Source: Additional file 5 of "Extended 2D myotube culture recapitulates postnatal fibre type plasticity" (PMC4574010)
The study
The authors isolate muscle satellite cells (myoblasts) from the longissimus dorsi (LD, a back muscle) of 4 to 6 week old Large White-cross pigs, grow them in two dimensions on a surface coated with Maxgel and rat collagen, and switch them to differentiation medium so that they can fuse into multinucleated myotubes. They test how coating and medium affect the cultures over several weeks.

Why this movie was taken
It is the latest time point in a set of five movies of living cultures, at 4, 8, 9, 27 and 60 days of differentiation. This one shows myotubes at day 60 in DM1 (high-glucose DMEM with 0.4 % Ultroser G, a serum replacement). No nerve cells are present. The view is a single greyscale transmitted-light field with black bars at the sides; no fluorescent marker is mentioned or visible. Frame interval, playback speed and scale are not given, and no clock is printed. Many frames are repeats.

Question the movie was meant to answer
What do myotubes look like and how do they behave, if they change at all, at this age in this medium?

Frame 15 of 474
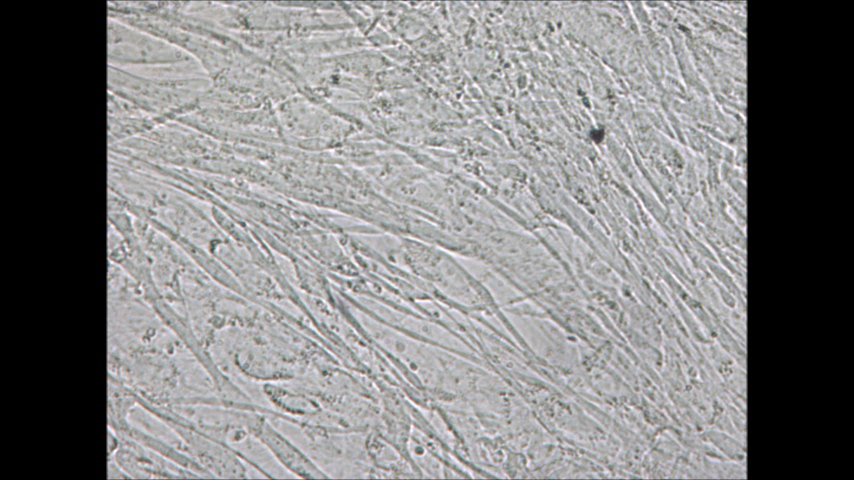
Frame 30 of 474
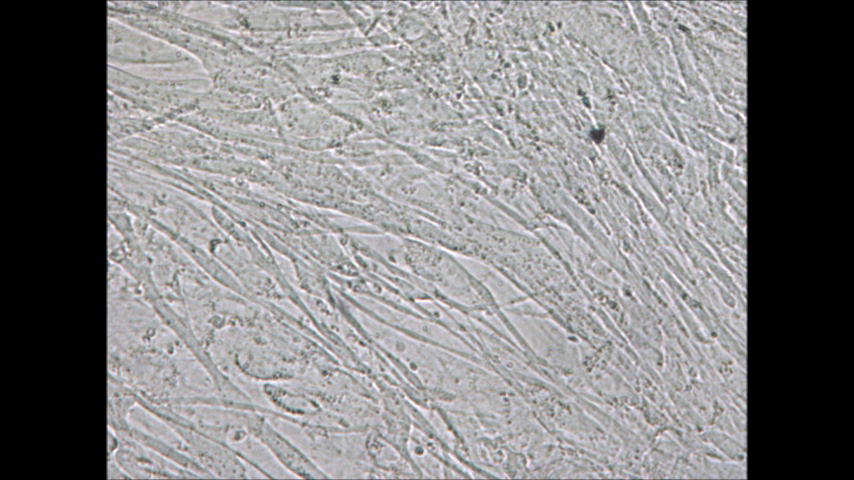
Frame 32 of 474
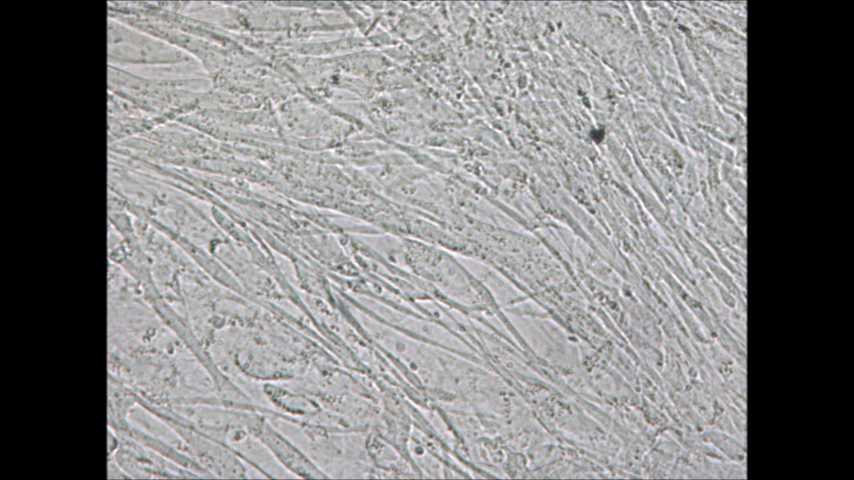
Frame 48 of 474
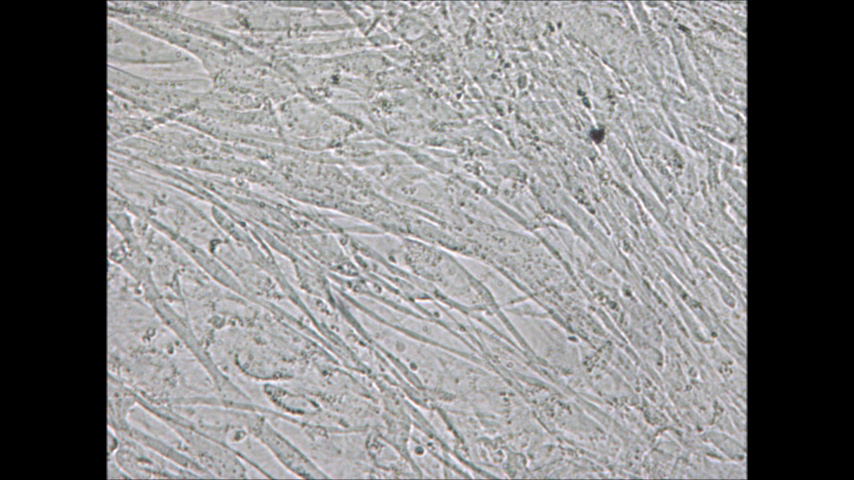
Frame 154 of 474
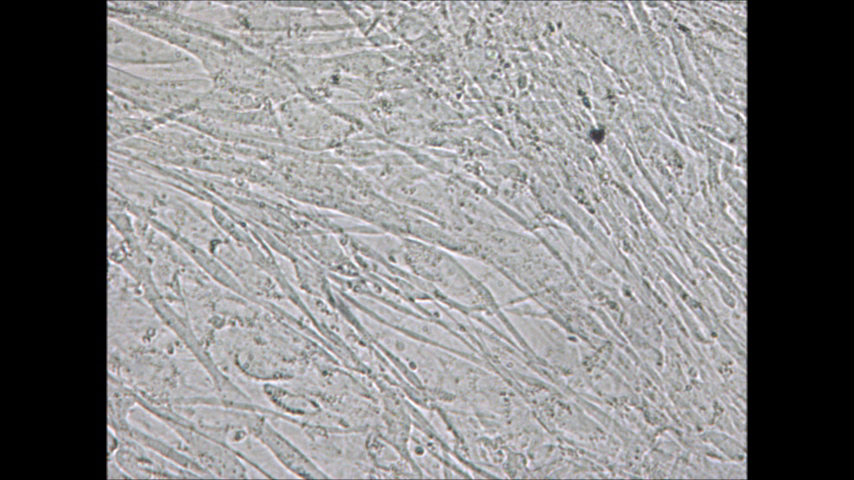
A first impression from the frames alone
Two separated muscle areas twitch together every time without a nerve, and agree even when a twitch is split between views. My notes record both areas smearing in all ten episodes. In the three split episodes (154-184, 200-230, 416-446) the share of blur in the two views is similar in both areas, so they agree to within a fraction of one held view. The material between them moves less, and the second area moves in another direction, so simple towing is unlikely. In rat myotube cultures without neurons, synchronous firing has been reported and incomplete fusion or coupling proposed. Here the inferred candidates are one branched syncytium joined outside the view, gap junctions, or one area triggering the other by stretch. The last is not excluded because any lead time is hidden. The close-ups here show only the broad myotube, so the second area rests on my earlier notes. They also say that areas in the day 4 movie moved at different rates, so coupling might increase with age, but one field per age cannot show this.

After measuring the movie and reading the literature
One connected twitch, plus a corner twitching along
In one 60-day-old nerve-free pig muscle culture, the two "separate" twitching areas move as stretches of one continuous band in all ten recorded twitches; a third area in the top-left corner moves in the same ten twitches but in another direction, and why it does so is untested.

Tests that could not be run come first: nothing in this movie can show shared cytoplasm, gap junctions, or which area leads, because each held view smears a whole stretch of time. What follows is about motion in one field.

The 474 frames hold about 31 different views. Fitting a small shift to every patch recovered ten twitches, three split between views, as the first reader counted.

The timing claim holds. The broad granular myotube and the area beyond its lower-right end move in 10 of 10 twitches, even when the template leaves out the view tested. Shifting one record against the other drops the correlation from 0.95 to 0.52 at best.

The separation claim does not. Motion does not drop between the two areas (about 0.8 pixels in the supposed gap, 0.7-0.8 in the second area), and the arrows turn gradually and point back along the band. In the lower-right area the tissue is lengthened, not shortened, in 7 of 7 whole-view twitches: the reader's refutation test came out for towing. Against this, strain over gap plus end is nearly zero and one line shows a plateau, so two cells in series remain possible. I put one continuous band at 75%.

The upper-left corner also moves in 10 of 10 twitches, but upward. A less mobile strip lies between it and the band, though it is shallow at the left edge. The visible band is probably not dragging it. Whether it is an off-screen branch, pulled by an unseen bundle, or a coupled cell is untested. Its high correlation proves little, since the passive strip scores 10 of 10 as well.

The split twitches do not settle timing. Shares agree within about one to two errors; the lower right is larger in 3 of 3 pairs, but camera read-out could do that.

Of four other movies, one clearly shows separated areas beating together: day 8, 41 of 45 beats at zero lag across an almost still gap. Day 27 shares 4 of 4 onsets in one pair and 1 of 4 in another. Day 4 runs at independent rates; day 9 does in one pair, while another pair gave r=0.62. One field per age gives no trend.

All five figures were opened and none plots contraction; the text reports contractions without synchrony. Synchronous firing in neuron-free rat myotubes is published (PMC5095645). What is left is a pig, day-60 example of low interest.

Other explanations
(1) Two myotubes firing together by gap junctions or incomplete fusion. For: 10 of 10 shared twitches. Against: moving gap, direction, and lengthening in 7 of 7. About 15% for the lower-right area. Needs dye transfer, blocker or voltage imaging; not possible here. (2) One area triggers the other by stretch: needs lead time, hidden by the held views. About 5%. (3) Whole-field shake or codec: controls move little, directions differ, encoder refreshes do not match twitches. Under 2%. (4) Chance match of independent rhythms: best circular shift 0.51-0.52 against 0.95-0.99. (5) Upper-left area only: off-screen branch of the same syncytium, off-screen bundle pulling both, or coupled separate cells. Simple towing by the visible band is unlikely because the direction differs, but the three cannot be told apart, and passive tissue shows equally high r.

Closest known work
Nearest opened: PMC5095645 (passages): neuron-free rat myotube cultures on electrode arrays fire in apparent synchrony over 0.8 x 0.8 mm, spread estimated at 150-200 cm/s; authors propose incomplete fusion, electrical coupling or branches of one cell and do not discriminate. Same: aneural, spontaneous, shared timing, same candidates. Differs: rat, electrical, young cultures, far finer timing. Left as new here: only that shared-beat motion can be seen in a pig culture at day 60 (one field, one extra area). PMC4574010 (opened): the source, contractions without synchrony. PMC3990038, PMC5457768 and PMC11141631 were seen as search results only; none of their openings describes this case.

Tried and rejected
A wave starting at the lower right: 3 of 3 pairs share the sign, but each difference is about one error or less, the left edge breaks the order (0.51/0.58/0.21), and line-by-line camera read-out or drift would give the same row trend. Coupling rising with age: one field per age, and day 8 already beats one-for-one. Divergence map for active shortening: too noisy; replaced by the axial-strain fit. Correlation alone as evidence of independent contraction: rejected, passive controls also correlate.

